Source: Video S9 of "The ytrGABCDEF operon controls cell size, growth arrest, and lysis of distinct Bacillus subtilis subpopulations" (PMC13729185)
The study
The authors examine the ytrGABCDEF operon, which encodes putative ABC transporter proteins and the repressor YtrA, by comparing strains lacking the whole operon or parts of it at 37 °C, at 24 °C and after a shift from 37 to 24 °C.

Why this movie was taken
It is one of a series of timelapses, one per strain, following single cells after a temperature shift. The strain is PD2, captioned ΔytrC; the preceding video (strain PD3) has the same genotype label, so one of the two may be mislabelled (possibly ΔytrD). Overnight cultures grown at 37 °C were diluted, grown in liquid at 24 °C for 4 h, readjusted to OD600 0.05 and spotted on a thin 1.2% agarose/10% LB pad. Single panel, phase contrast, no fluorescent marker; lower phase density can indicate loss of cell contents. Filmed at 24 °C, one image every 5 min for a stated 6 h (the file has 82 frames, slightly more than that implies). Field of view 134.5 µm; no printed clock or scale bar.

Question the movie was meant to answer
How do individual cells of this strain behave over several hours at 24 °C?

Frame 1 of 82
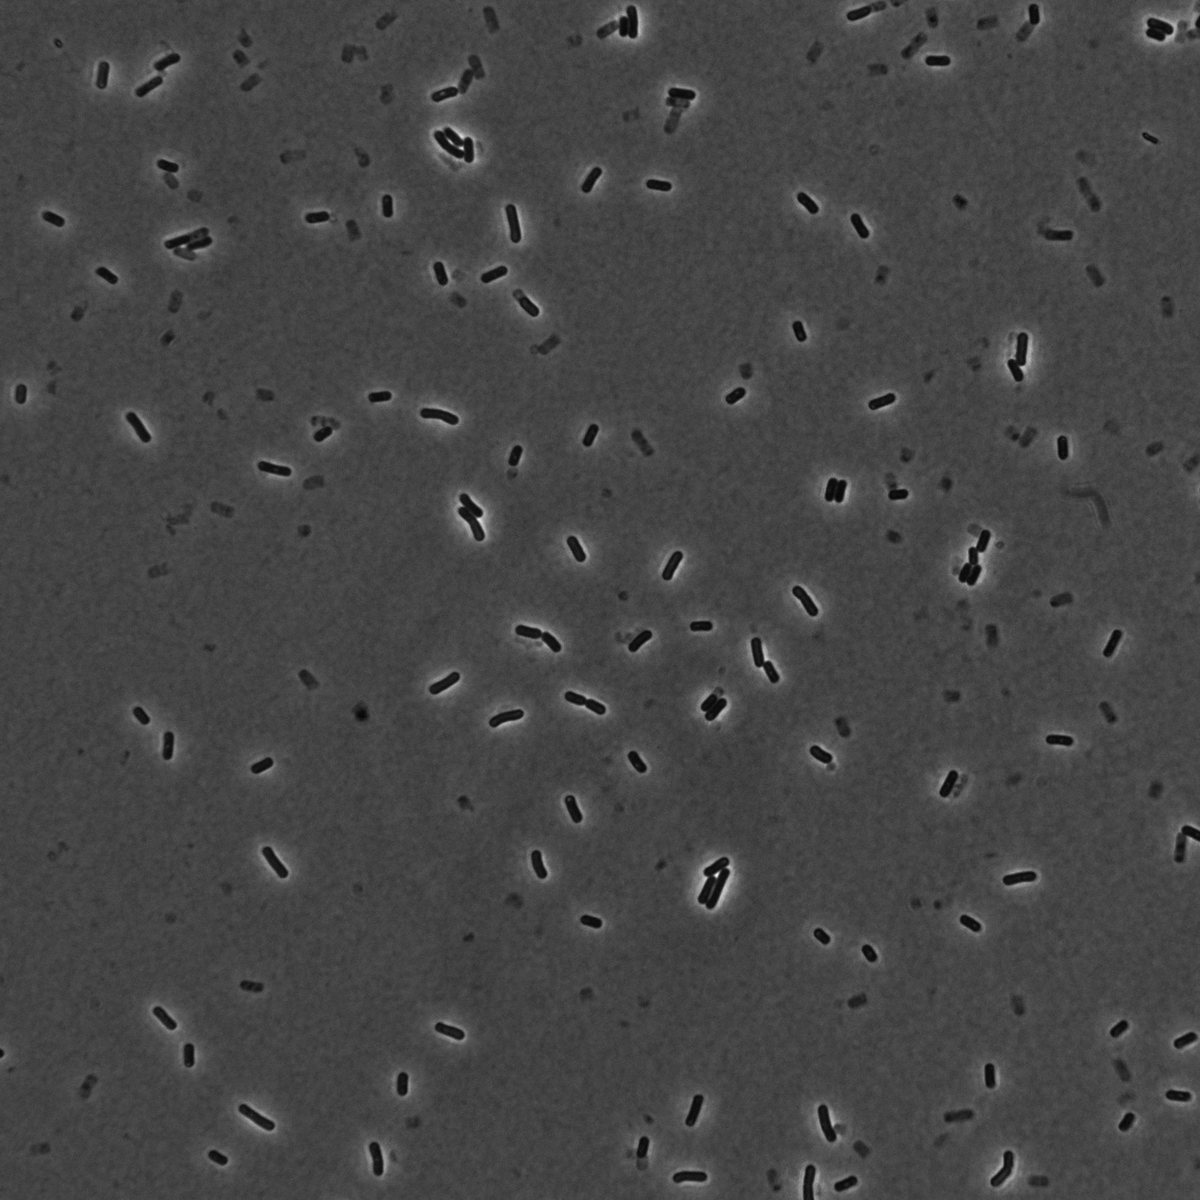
Each rod here is a Bacillus subtilis cell: cytoplasm packed with protein and ribosomes, which makes it phase-dark, held under turgor by a thick peptidoglycan wall. To grow, the cell inserts new wall along its sides while autolysins cut old wall, then builds a septum and splits; an imbalance between synthesis and cutting can end in lysis. The ytr operon encodes putative ABC transporter parts and their repressor YtrA. In other work, wall-targeting antibiotics and cold shock induce it and its overexpression thickens the wall (PMC8060467). This strain, captioned ΔytrC, appears as ΔytrD in another study's strain list (PMC12772383), so YtrD is probably the missing membrane subunit. The movie asks whether such cells can grow, divide and stay intact at 24 °C, where membranes are stiffer and enzymes slower.

After 4 h at 24 °C in liquid, the population is already mixed. Roughly a hundred dense, smooth rods or small groups, mostly about 2–4 µm long, lie among a similar number of pale, mottled bodies and fragments. Many of these keep a cell outline but have lost density, so they are probably lysed cells whose walls persist. They died before filming, so this frame cannot say when or whether cold caused it.

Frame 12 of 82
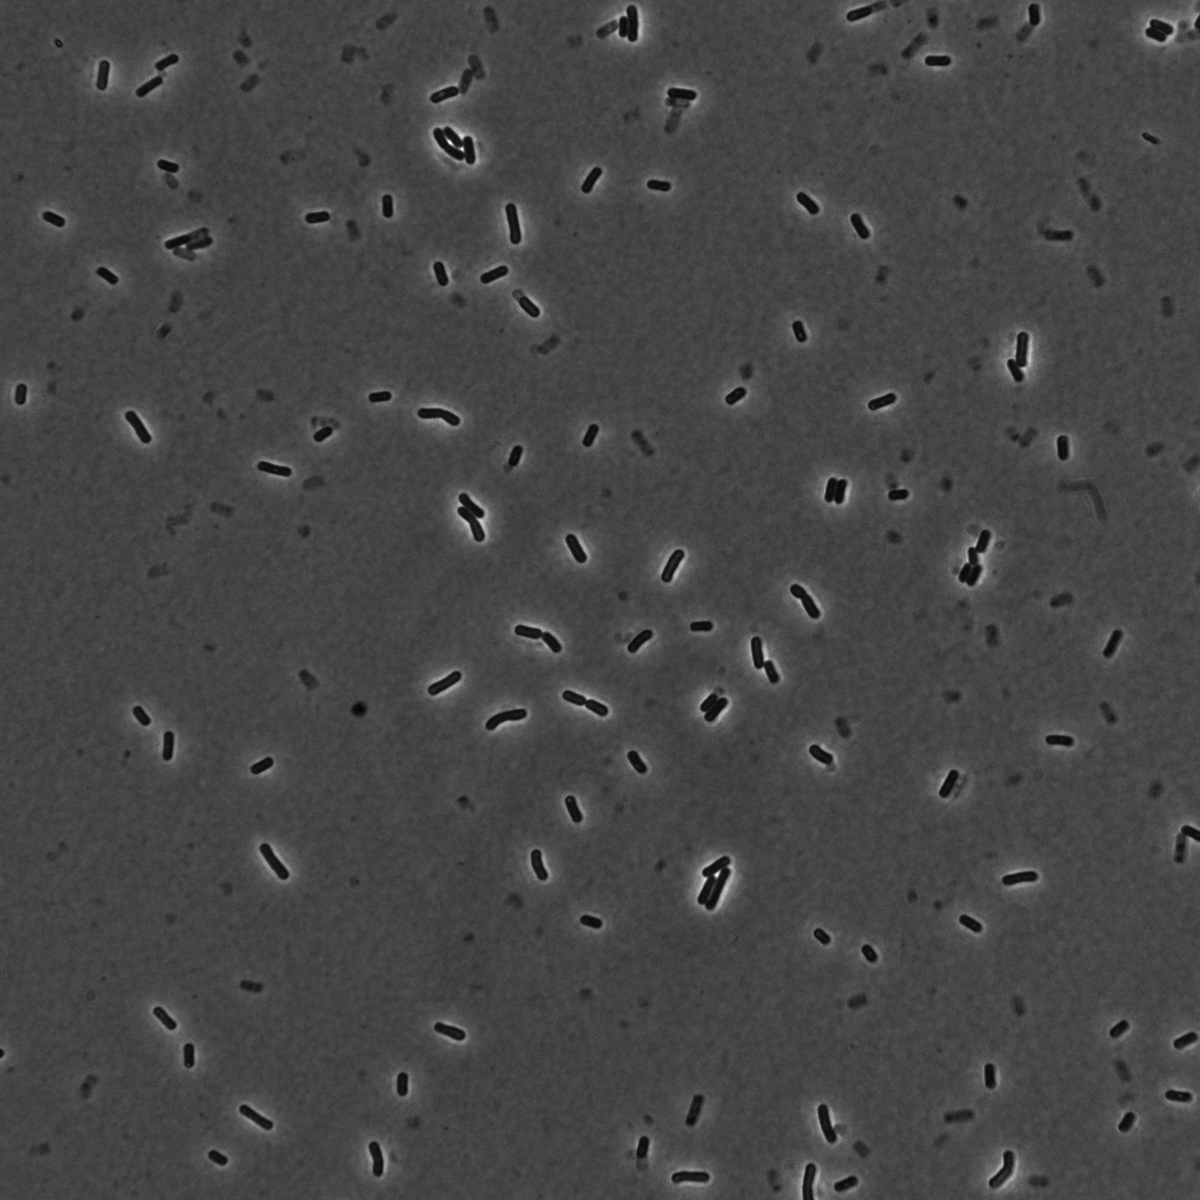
Over about 55 min most dense cells stay intact but barely grow, while a minority slowly add length. In the centre of the field, a few of the longest rods lengthen by roughly a tenth and become more angled or notched near the middle, probably where a septum is maturing and autolysins are starting to separate the daughters. Many short rods keep almost the same length. Growth is therefore uneven: the elongating cells must be inserting wall, while the others may be lagging after transfer to dilute medium, limited by cold, or no longer viable. In the wild-type movie of this series, every intact rod lengthens in the same interval, several by 30–70%. The pad and temperature alone therefore do not impose this slow start, although one movie per strain cannot pin it on the mutation.

Lysis is not widespread in this interval. One rod near the lower edge gradually becomes less dense and mottled while its neighbours do not, which points to leakage. The pale bodies persist without regaining density or growing, which supports reading them as dead cells with residual walls.

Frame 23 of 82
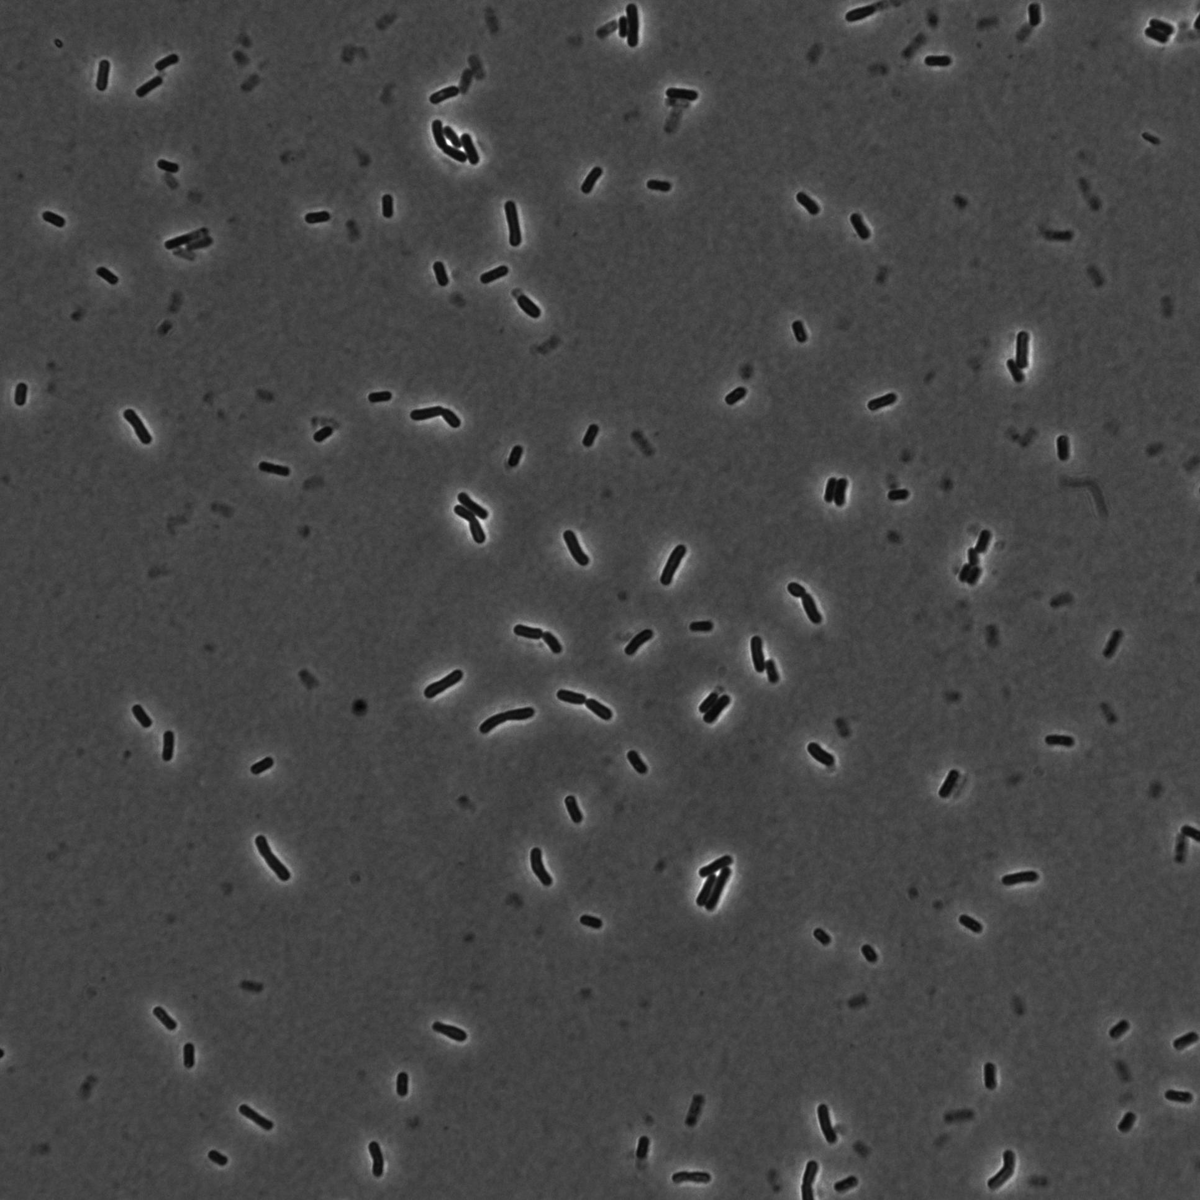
The growing minority is speeding up, which suggests these cells are coming out of a lag after transfer to the pad. Several long rods in the centre and lower left add roughly a fifth to a quarter of their length in 55 min, against about a tenth before, while keeping their width. Wall insertion along the sides therefore still works at 24 °C in these cells, at a rate that would double them in about 2.5–3.5 h. In two of them a gentle curve has sharpened into a hinge, probably a completed septum whose outer wall is being cut so the daughters pivot apart. In the upper cluster, a curved rod bends more sharply, either at a septum or because touching neighbours block its growth.

Many short dense rods still add no visible length. Most keep their density, so they are arrested or dormant, or dead without having lysed. I see no abrupt lysis, but slow loss continues: the rod near the lower edge fades slightly further, and another near the right edge begins to lose density, while other inert rods hold steady. That contrast favours leaking contents over a focus change.

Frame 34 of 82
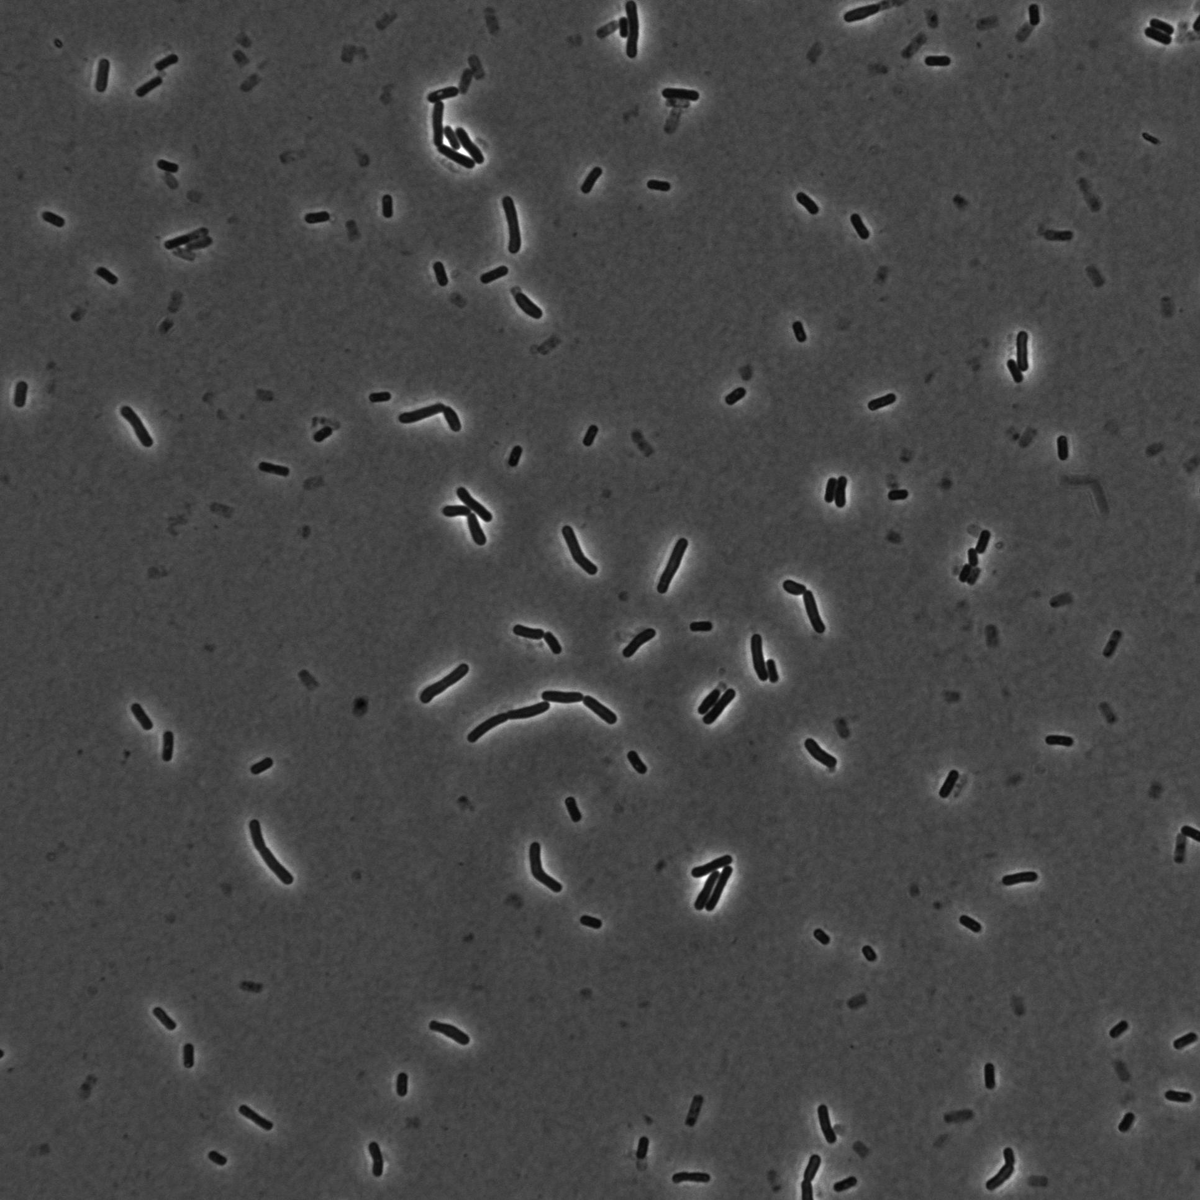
The growing minority has accelerated again and is now completing division. The fastest rods, in the centre and lower left, add roughly 30–45% in 55 min, equivalent to doubling in about 1.7–2.5 h, with no obvious bulging or thinning. Their sidewall synthesis and autolytic cutting therefore appear balanced, and the earlier slowness in these cells looks like lag rather than a lasting limit.

Septa are also becoming functional. The longest central rod develops a mid-length notch, and its tip grows out to meet a neighbouring pair. In the upper cluster, the curved rod resolves into two straight segments at a sharp angle, so its bend was most likely a division site, with crowding perhaps only adding to it. Daughters in a nearby Y-shaped group also pivot apart, probably as autolysins open the outer wall.

Most short dense rods still do not elongate, which deepens the split between growers and non-growers. None bursts, but the non-growing rod near the right edge turns mottled as it keeps losing density in small steps within an unchanged outline, probably by slow leakage. The others remain arrested, or dead but intact.

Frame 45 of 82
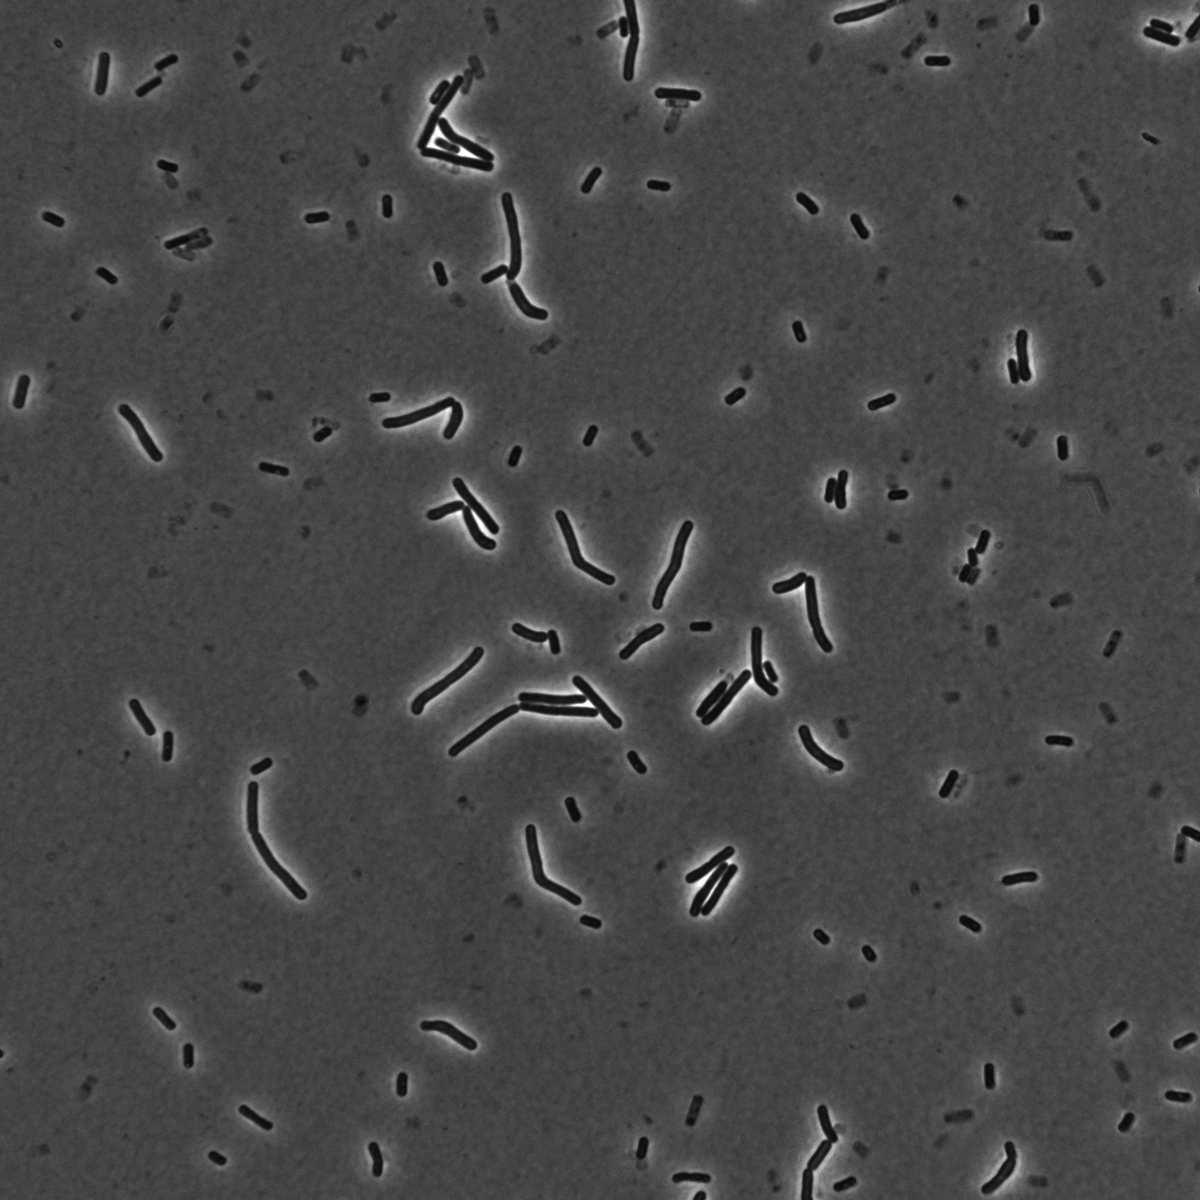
The growing subpopulation has sped up once more. The fastest rods, in the centre and lower left, lengthen by roughly 50–75% in 55 min, equivalent to doubling in about 70–95 min, and keep a uniform width. Their wall synthesis evidently keeps pace with faster cytoplasmic growth, so the genotype and 24 °C do not prevent sustained growth in these cells.

Daughters are separating mechanically too. The central end-to-end chain parts in its middle, and the two inner segments slide past each other to lie side by side, probably because elongation buckles a junction weakened by autolysins. In the upper cluster, growing rods push against neighbours and open into a triangle.

Short rods within a few micrometres of these growers still do not elongate. Local nutrients and temperature should be similar there, which favours a difference within the cells: dormancy, damage or death without lysis. A few slower rods now lengthen by about a third, so some lags were merely longer. No dense cell clearly lyses.

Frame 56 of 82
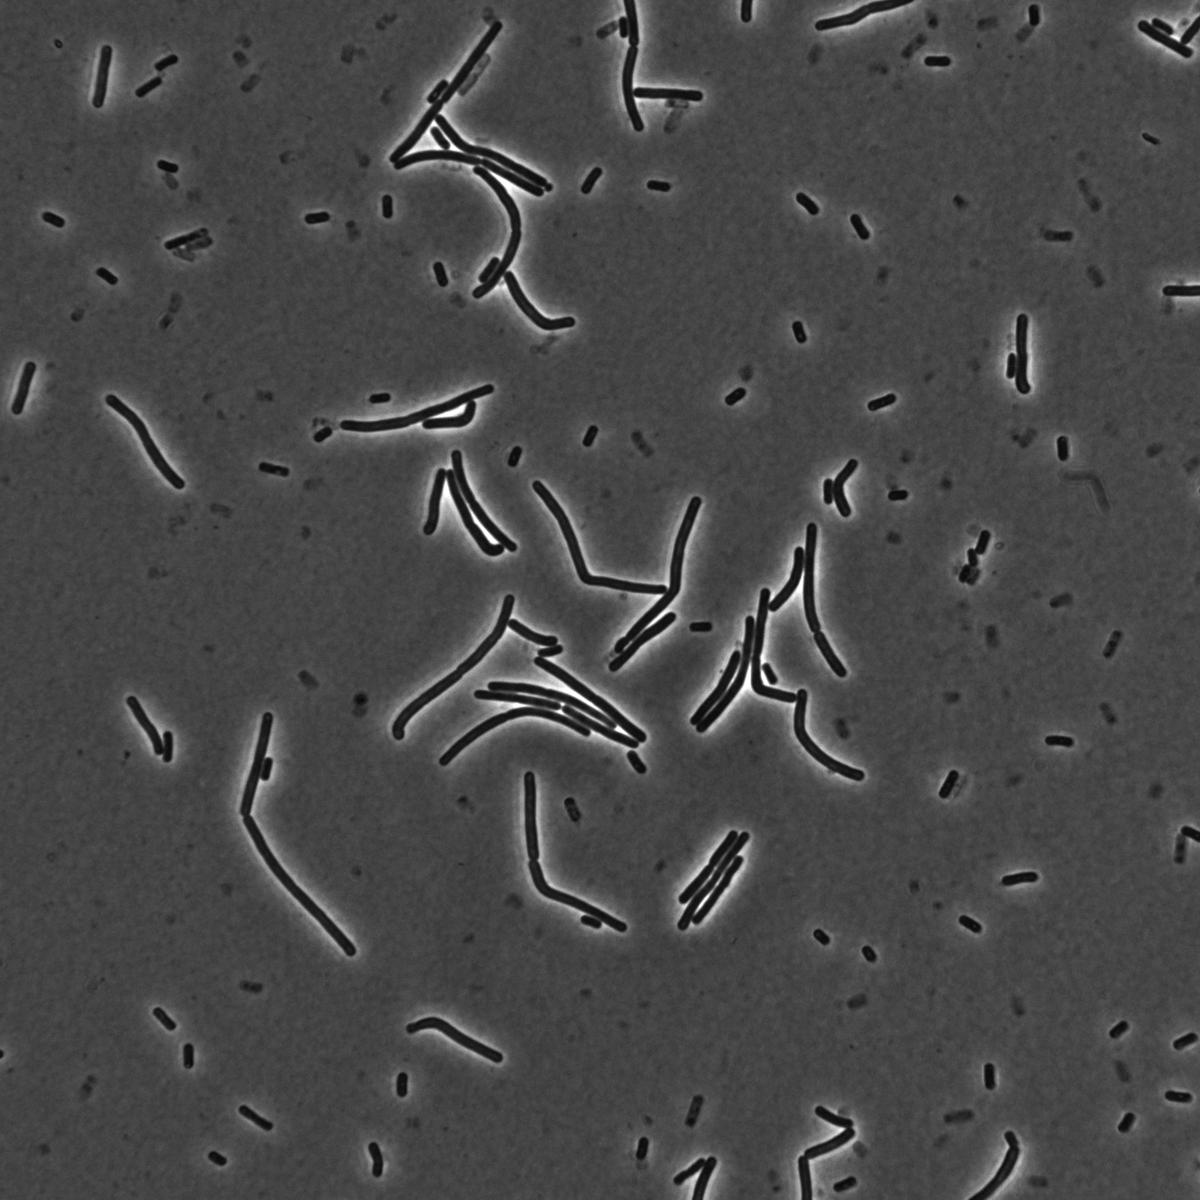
The fastest growers now about double their total length in 55 min, against 70–95 min before, with constant width. The growers' wall synthesis machinery has therefore not yet reached its limit at 24 °C. Slower rods gain about 40–75%, and a few late starters are lengthening too.

Elongation is outpacing visible separation: some smooth segments reach nearly 20 µm. They are probably chains, since fast-growing B. subtilis often stays linked and phase contrast can hide flat septa, but true filaments from delayed division cannot be excluded. Separation does continue, with new notches and hinges in several long rods. Once hinged, daughters slide and align side by side: the central rods pack into a bundle while one bows into an arc, and the lower trio becomes parallel.

Most short rods remain inert, and a growing chain in the lower left pushes one aside. One inert rod below the central bundle turns pale and mottled within a single 5 min step at the start of this interval, before any grower touches it, and then stays pale within the same outline. Its wall probably breached suddenly and let part of its contents out. At least some non-growers are thus dying rather than dormant, and contact is not needed for it.

